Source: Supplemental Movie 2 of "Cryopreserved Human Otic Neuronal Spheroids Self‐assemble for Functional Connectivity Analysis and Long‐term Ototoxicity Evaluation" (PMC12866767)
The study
The authors make human otic neuronal spheroids, meant to model the spiral ganglion neurons of the inner ear, from frozen precursor cells derived from human embryonic stem cells. They test the spheroids' neuronal properties, their behaviour beside other tissues, and their response to drugs toxic to the ear.

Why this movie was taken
It is one of two live recordings of a three-part coculture in Matrigel: an otic spheroid (day 25-40 of 3D culture), a human cortical organoid, and an explant of the middle turn of the basilar membrane from a postnatal day 3 mouse cochlea. Only the spheroid carries AAV-CaMKIIa-GCaMP6s (green), a calcium indicator expressed in glutamatergic neurons and used here to make them visible; the other two tissues are unlabelled. Filming on a confocal microscope began after 24 h of incubation, with a frame every 15-20 min. Single green panel; printed clock 0 to about 60 h (h:min:s); scale bar 70 µm. No label says which partner tissue, if any, lies in this field.

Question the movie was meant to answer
What do the labelled spheroid cells and their processes do over time in the coculture?

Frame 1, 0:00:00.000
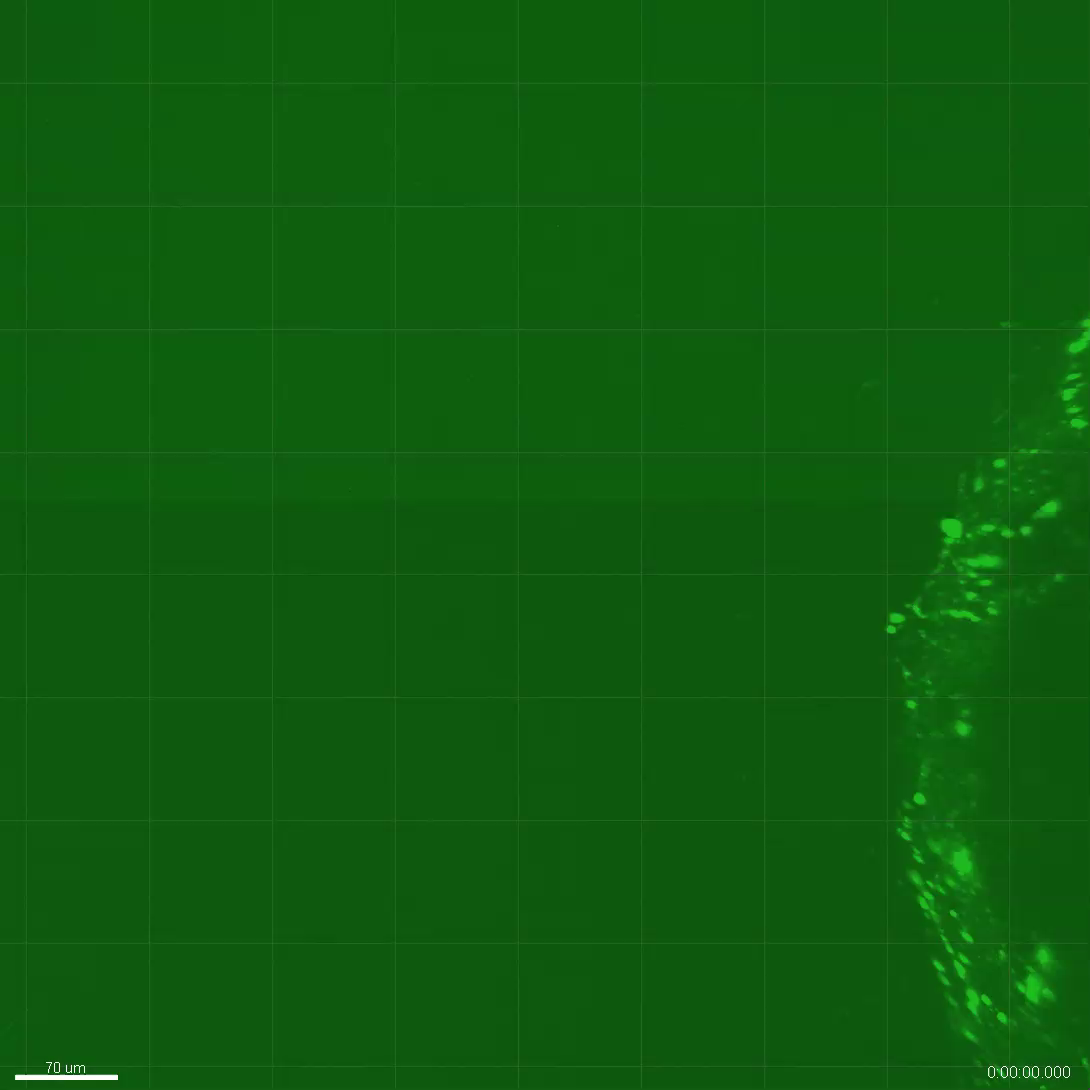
The otic spheroid is a ball of human neurons and their precursors, modelled on the spiral ganglion. Native spiral ganglion neurons are bipolar and glutamatergic: one process reaches the hair cells on the basilar membrane, the other runs to the cochlear nucleus in the brainstem. Here a cochlear explant offers the peripheral partner, and a cortical organoid stands in for a central one. Both are unlabelled, so if either lies in this field it cannot be seen. Matrigel, rich in laminin, gives growth cones and migrating cells something to grip. The experiment asks whether the spheroid's cells stay put, send out processes or move out, and whether they head anywhere in particular.

After 24 h of coculture, GCaMP6s-expressing cells occupy a curved rim roughly 50-80 µm deep, presumably the spheroid's margin. Rounded bodies about 10 µm across sit at its outer edge, while lower down slender cells or process segments line up along the border. The darker interior probably reflects poor viral penetration or light loss at depth, though a lack of CaMKIIa-active neurons is possible. The gel beyond holds no clear long neurite, but one faint elongated structure already lies about 80 µm beyond the upper margin, so a growth cone or migrating cell may have left the rim before filming. GCaMP6s brightness mixes expression with calcium, and this frame interval cannot resolve firing.

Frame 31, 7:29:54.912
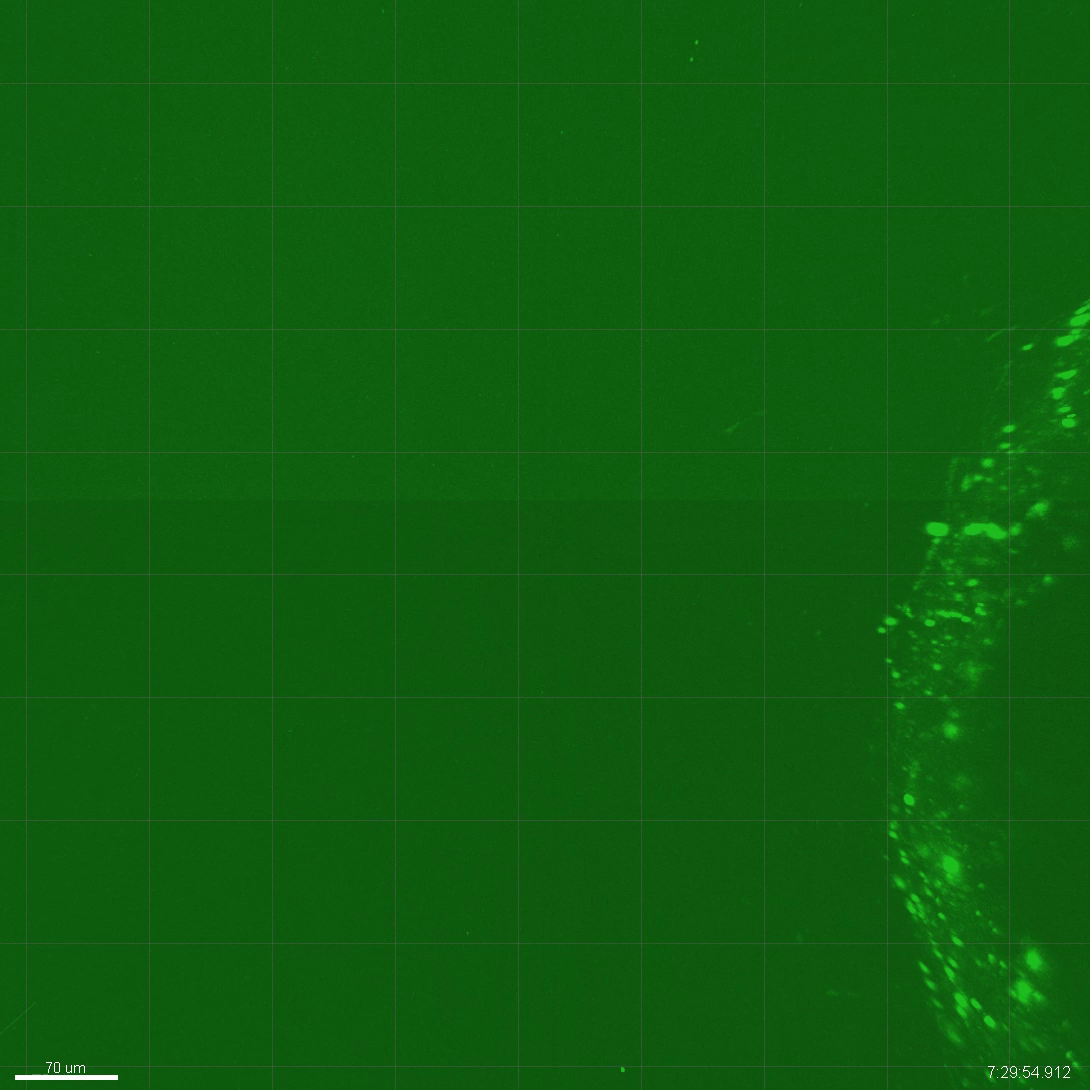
The spheroid's labelled rim stays coherent and creeps outward while at least one slender structure travels steadily through the gel beyond it. Most rim cells keep their neighbours, and inner and outer cells alike shift 6-10 µm outward over 7.5 h, about 1 µm/h. That common shift fits the spheroid settling and spreading against Matrigel, or drift, better than individual cells crawling out; a slight divergence between its upper and lower parts mildly favours spreading.

The faint streak beyond the upper margin can be followed almost continuously, and its front moves about 100 µm farther out, near 14 µm/h. Its elongated form, short tail and speed suit a growth cone or a slender migrating cell, but no continuous shaft ties it to the spheroid. Short fine strands also lie at the upper margin, where rim processes may be starting to probe the gel.

One neuron group in the upper rim brightens while its neighbour dims, and at about 5.75 h a deeper cell in the middle rim brightens abruptly and stays bright. Calcium, expression or focus could explain these changes. No target preference can be inferred.

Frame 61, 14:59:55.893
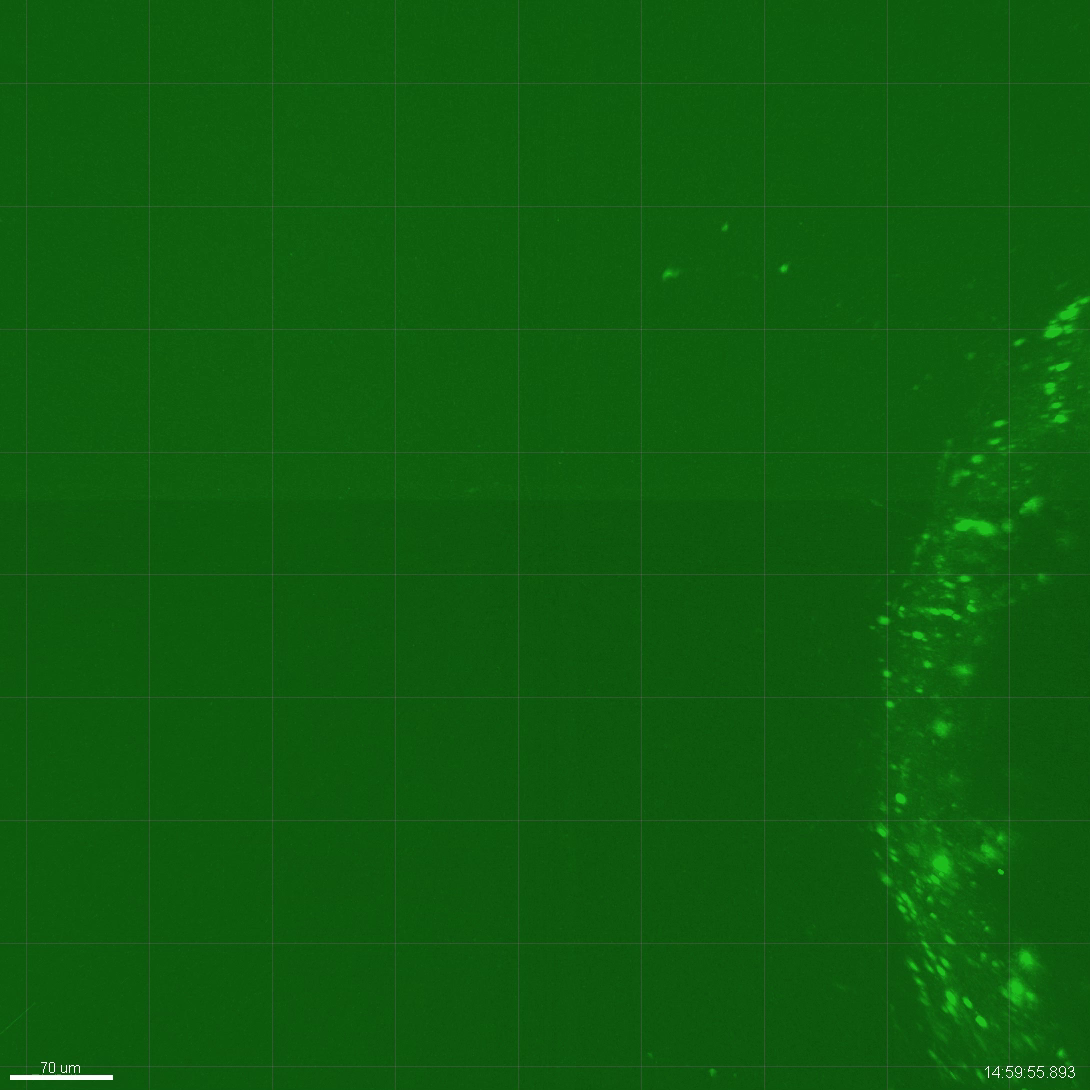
The spheroid has at least one long process in the gel beyond its upper margin, and that process turns into a row of beads. At 9 h a straight, already beaded thread about 105 µm long appears within one frame interval, pointing back to the rim. Over the next 1-2 h its shaft fades while separate GCaMP6s-positive spots persist along the same line. In injured axons, calcium enters as such swellings form, ahead of fragmentation [PMC7508847, PMC8973397]; that is a likely reading here. Entry into focus could explain the sudden appearance, but not so easily the replacement of shaft by beads.

Nearby, an elongated tip first seen at about 8.25 h runs outward at about 15 µm/h, pauses between roughly 11 and 13.5 h, then moves on, covering about 80 µm in all. A short thread trails behind it from about 11 h, which suits a growth cone on a lengthening neurite. The earlier streak pauses near 8-9.5 h, then advances at 25-30 µm/h until about 11 h, when it becomes too faint to follow.

Rim neurons shift another 5-8 µm outward. Deeper in the rim, a cell cluster brightens at about 11 h and remains visible, while a bright outer body disappears between about 11.75 and 12.5 h; calcium change or focus could explain either, and death is possible for the lost body.

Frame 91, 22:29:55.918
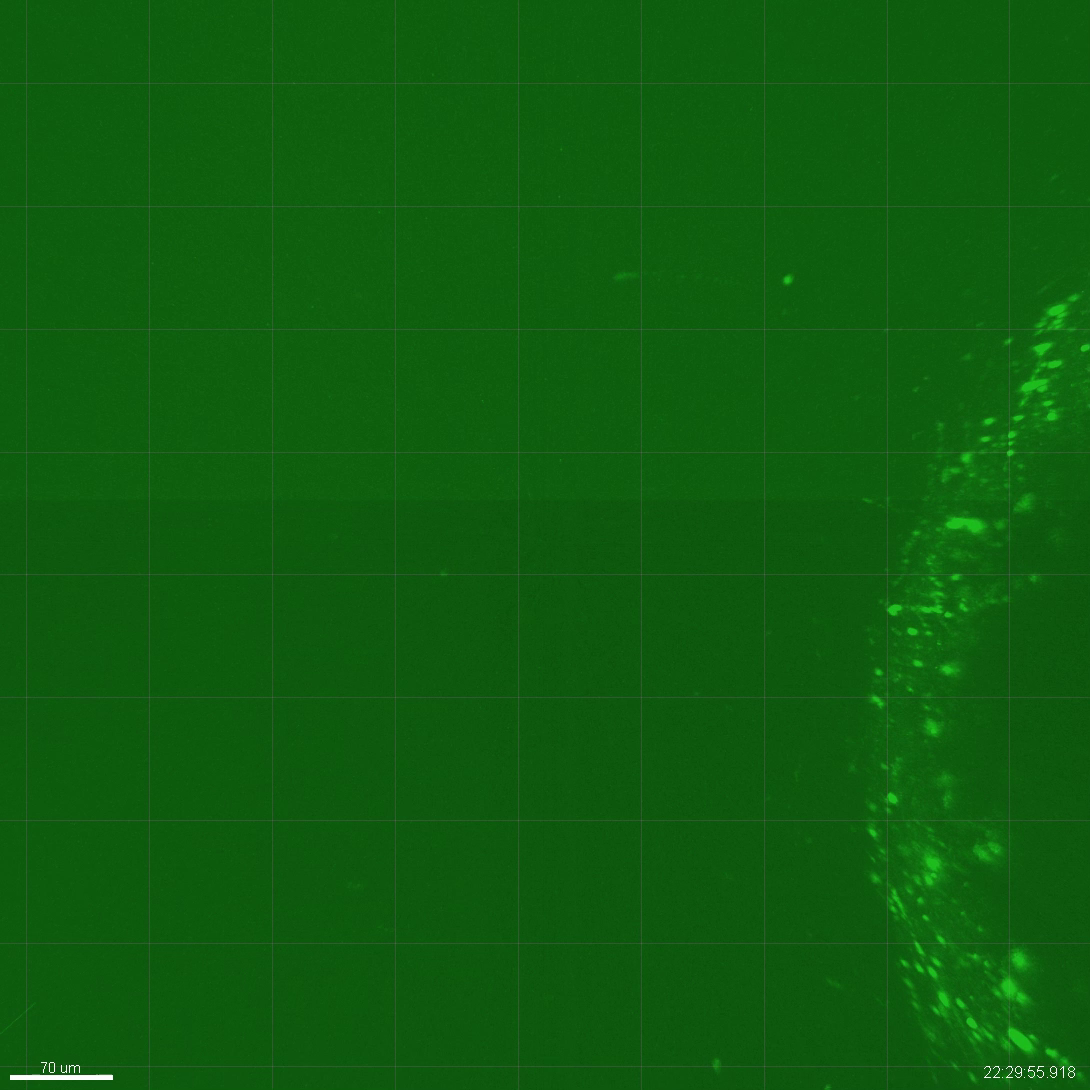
The spheroid now shows growing processes in the gel and, in its rim, one that probably breaks down. At 21.5 h a process about 80 µm long in the upper rim brightens almost end to end within one frame interval; within the next hour it pinches into separate ovals. A calcium surge followed by beading would look like this, and its speed and the narrowing shaft argue against slow expression change or focus alone.

Behind the elongated tip followed earlier, a faint thread becomes much clearer from about 15-16 h, running back about 70-80 µm toward the nearly stationary GCaMP6s-positive spot. The tip is therefore probably a growth cone. The spot lies on the line of the earlier beaded process, so it is more likely a bead than a cell body, and the two processes may cross or branch there. The tip gains only about 30 µm in 7.5 h, mostly after 19 h; such pauses are typical of growth cones. Other faint tips also advance: one covers about 70 µm from 19 h at roughly 20 µm/h, another nearly 300 µm out moves about 40 µm from 17 h.

Rim neurons shift another 5-7 µm outward as a group, while two persistent gel spots move 2-3 µm the other way. Drift of the whole field cannot explain that; slow spreading fits better.

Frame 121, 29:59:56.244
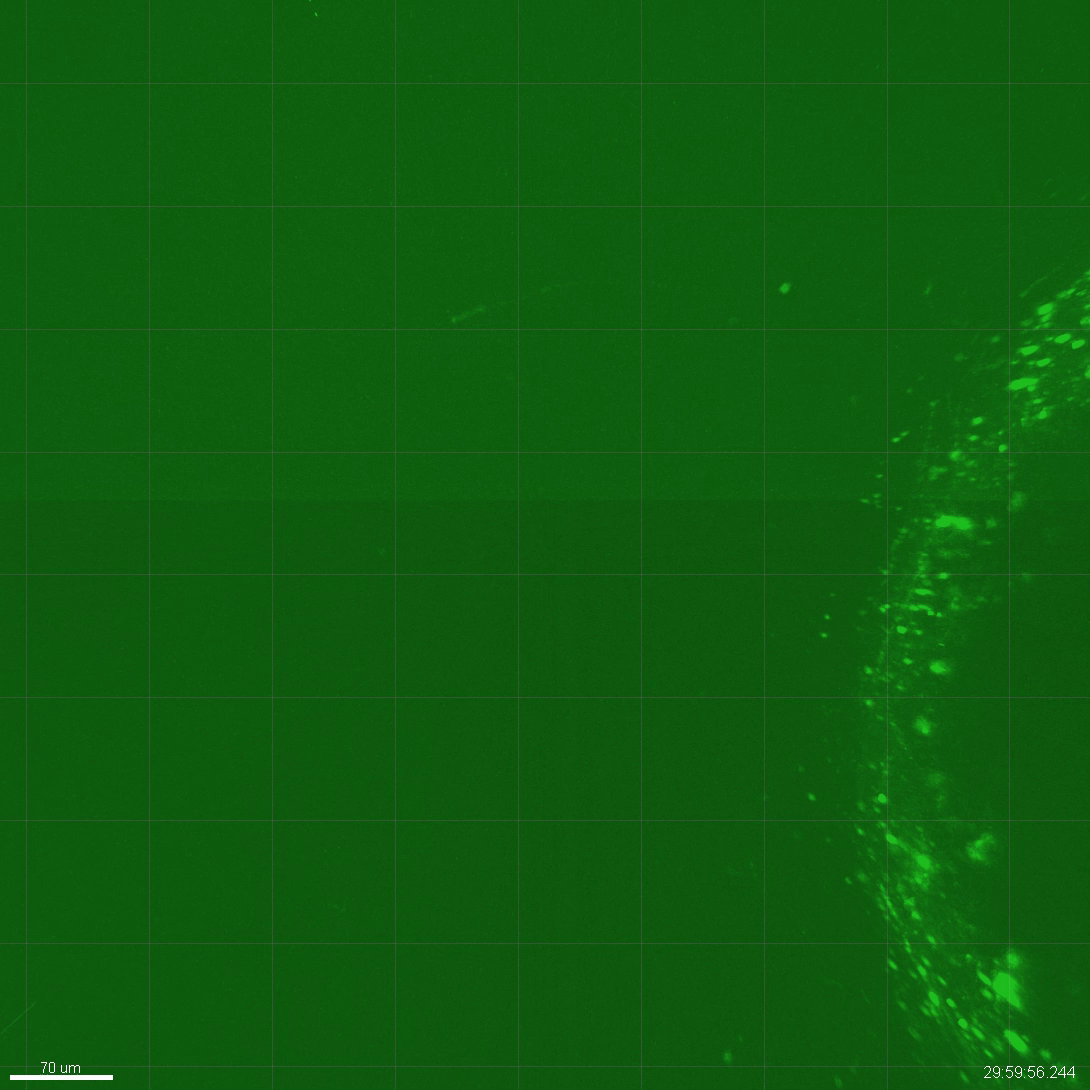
The spheroid's leading process has entered a fast growth phase. Its tip moves about 115 µm farther out, turning slightly off its earlier line; it peaks near 20 µm/h between about 24 and 26 h, then slows below 10 µm/h by the end. The GCaMP6s-positive spot behind it stays nearly still, so their separation about doubles to roughly 230 µm, and by about 28 h a nearly unbroken thread can be traced well over 100 µm behind the tip. This strengthens the neurite reading: a growth cone advancing while its shaft lengthens, probably by microtubule assembly and membrane addition. A migrating cell with a very long trailing process is now less likely.

At least four other faint tips move outward too, on both sides of the midline. The distal one gains some 55 µm, about 7 µm/h, and one below the midline runs about 60 µm in under 5 h. Outgrowth is therefore broad.

Just beyond the middle rim, two small bodies appear within one frame interval at 26.5 h; a faint thread near them at 27 h is followed by a row of spots by 27.75 h. They barely move afterwards, so they are probably beads on processes already there, not emigrating cells; focus remains possible.

Rim neurons shift about 5-8 µm outward, more in the upper part, while persistent gel spots stay or move slightly inward. This favours spreading over whole-field drift.

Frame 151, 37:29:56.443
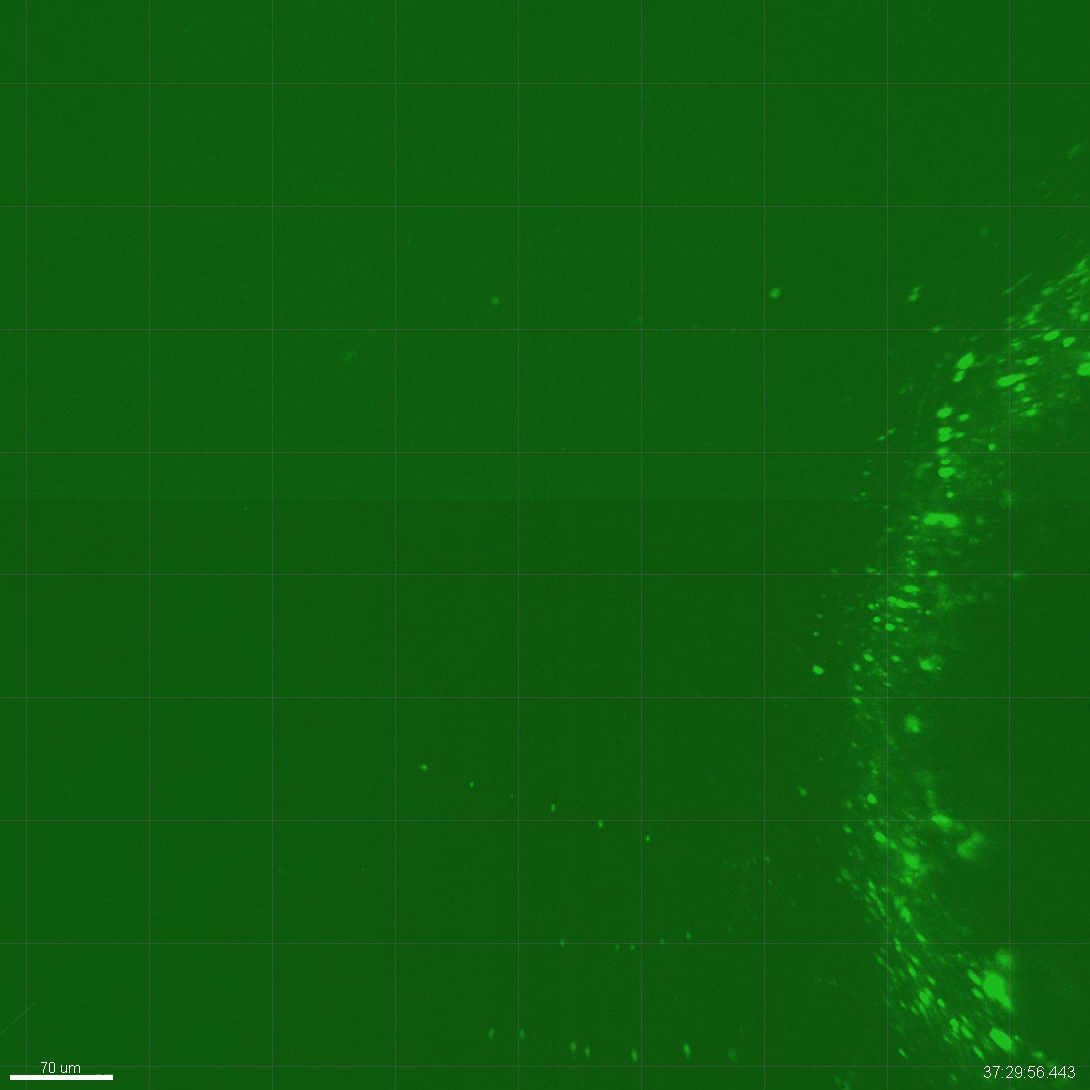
Several of the spheroid's processes probably bead and begin to fragment within a few hours. At 33 h a process roughly 110 µm long in the upper rim becomes bright end to end within about half an hour, then splits over the next 1-3 h into separate ovals that persist. A shorter strand just outside the middle rim brightens by 33.25 h and shrinks to one or two rounded spots. GCaMP6s would report such surges if calcium rose. In injured axons, intra-axonal calcium rises just before fragmentation [PMC8973397]; beading can be reversible, but no shaft returns here.

In the gel, three rows of spots appear beyond the lower rim. The lowest lights up almost whole within one interval at 32.25 h, the middle one near 33.75 h. The uppermost starts at its far end at about 35.5 h and spreads about 150 µm toward the spheroid in little over an hour. A wave of calcium or beading along one neurite would do this; cells crawling into place would not. The rows reach roughly 300 µm out, so outgrowth was wider than it seemed, along processes previously too dim to see.

The leading tip gains about 60 µm by 34 h, then slows to roughly 4 µm/h and fades, perhaps stalling or leaving focus. The spot far behind it moves outward about 7 µm, the rim 6-10 µm, but the lowest row does not follow, so uniform drift is unlikely.

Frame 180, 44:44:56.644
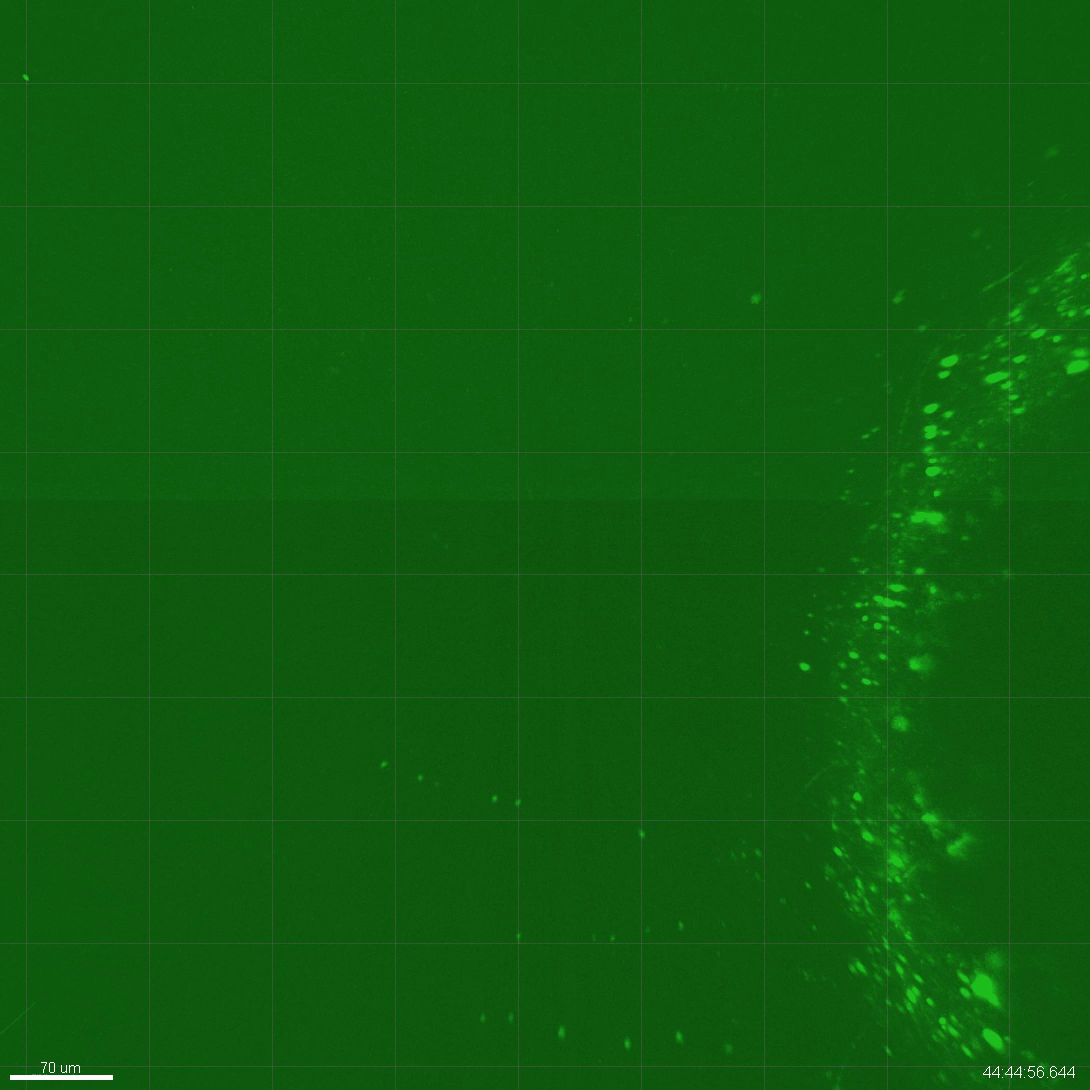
The spheroid's outgrowth now combines growth with what looks like the shortening of a broken process. In the uppermost of the three rows beyond the lower rim, the innermost GCaMP6s-positive spot moves only about 4 µm, while the other main spots travel outward by 28 µm at the far end, 35-40 µm behind it and nearly 60 µm next to the gap. The last of these jumps about 15 µm within one interval at 39 h. Beads on a stretched neurite would behave so if the shaft parted beside the innermost one and the outer piece recoiled, then shortened toward its far end. Mobile varicosities are possible, but fit the jump less well.

The middle row does the opposite: outward shifts grow from under 10 µm near the spheroid to 30 µm at its far end, so it stretches. The lowest row slides about 10 µm, largely sideways, which the rim does not.

Beyond the upper margin, a faint new tip runs more than 110 µm between about 38 and 44.5 h, near 19 µm/h, as a growth cone would. The earlier leading tip gains roughly 10 µm, no more than the spot behind it, and almost vanishes.

The upper-rim ovals keep their order and regain no shaft, as expected of beads or fragments without cells to clear them. Rim neurons shift 7-11 µm together, slightly faster than before.

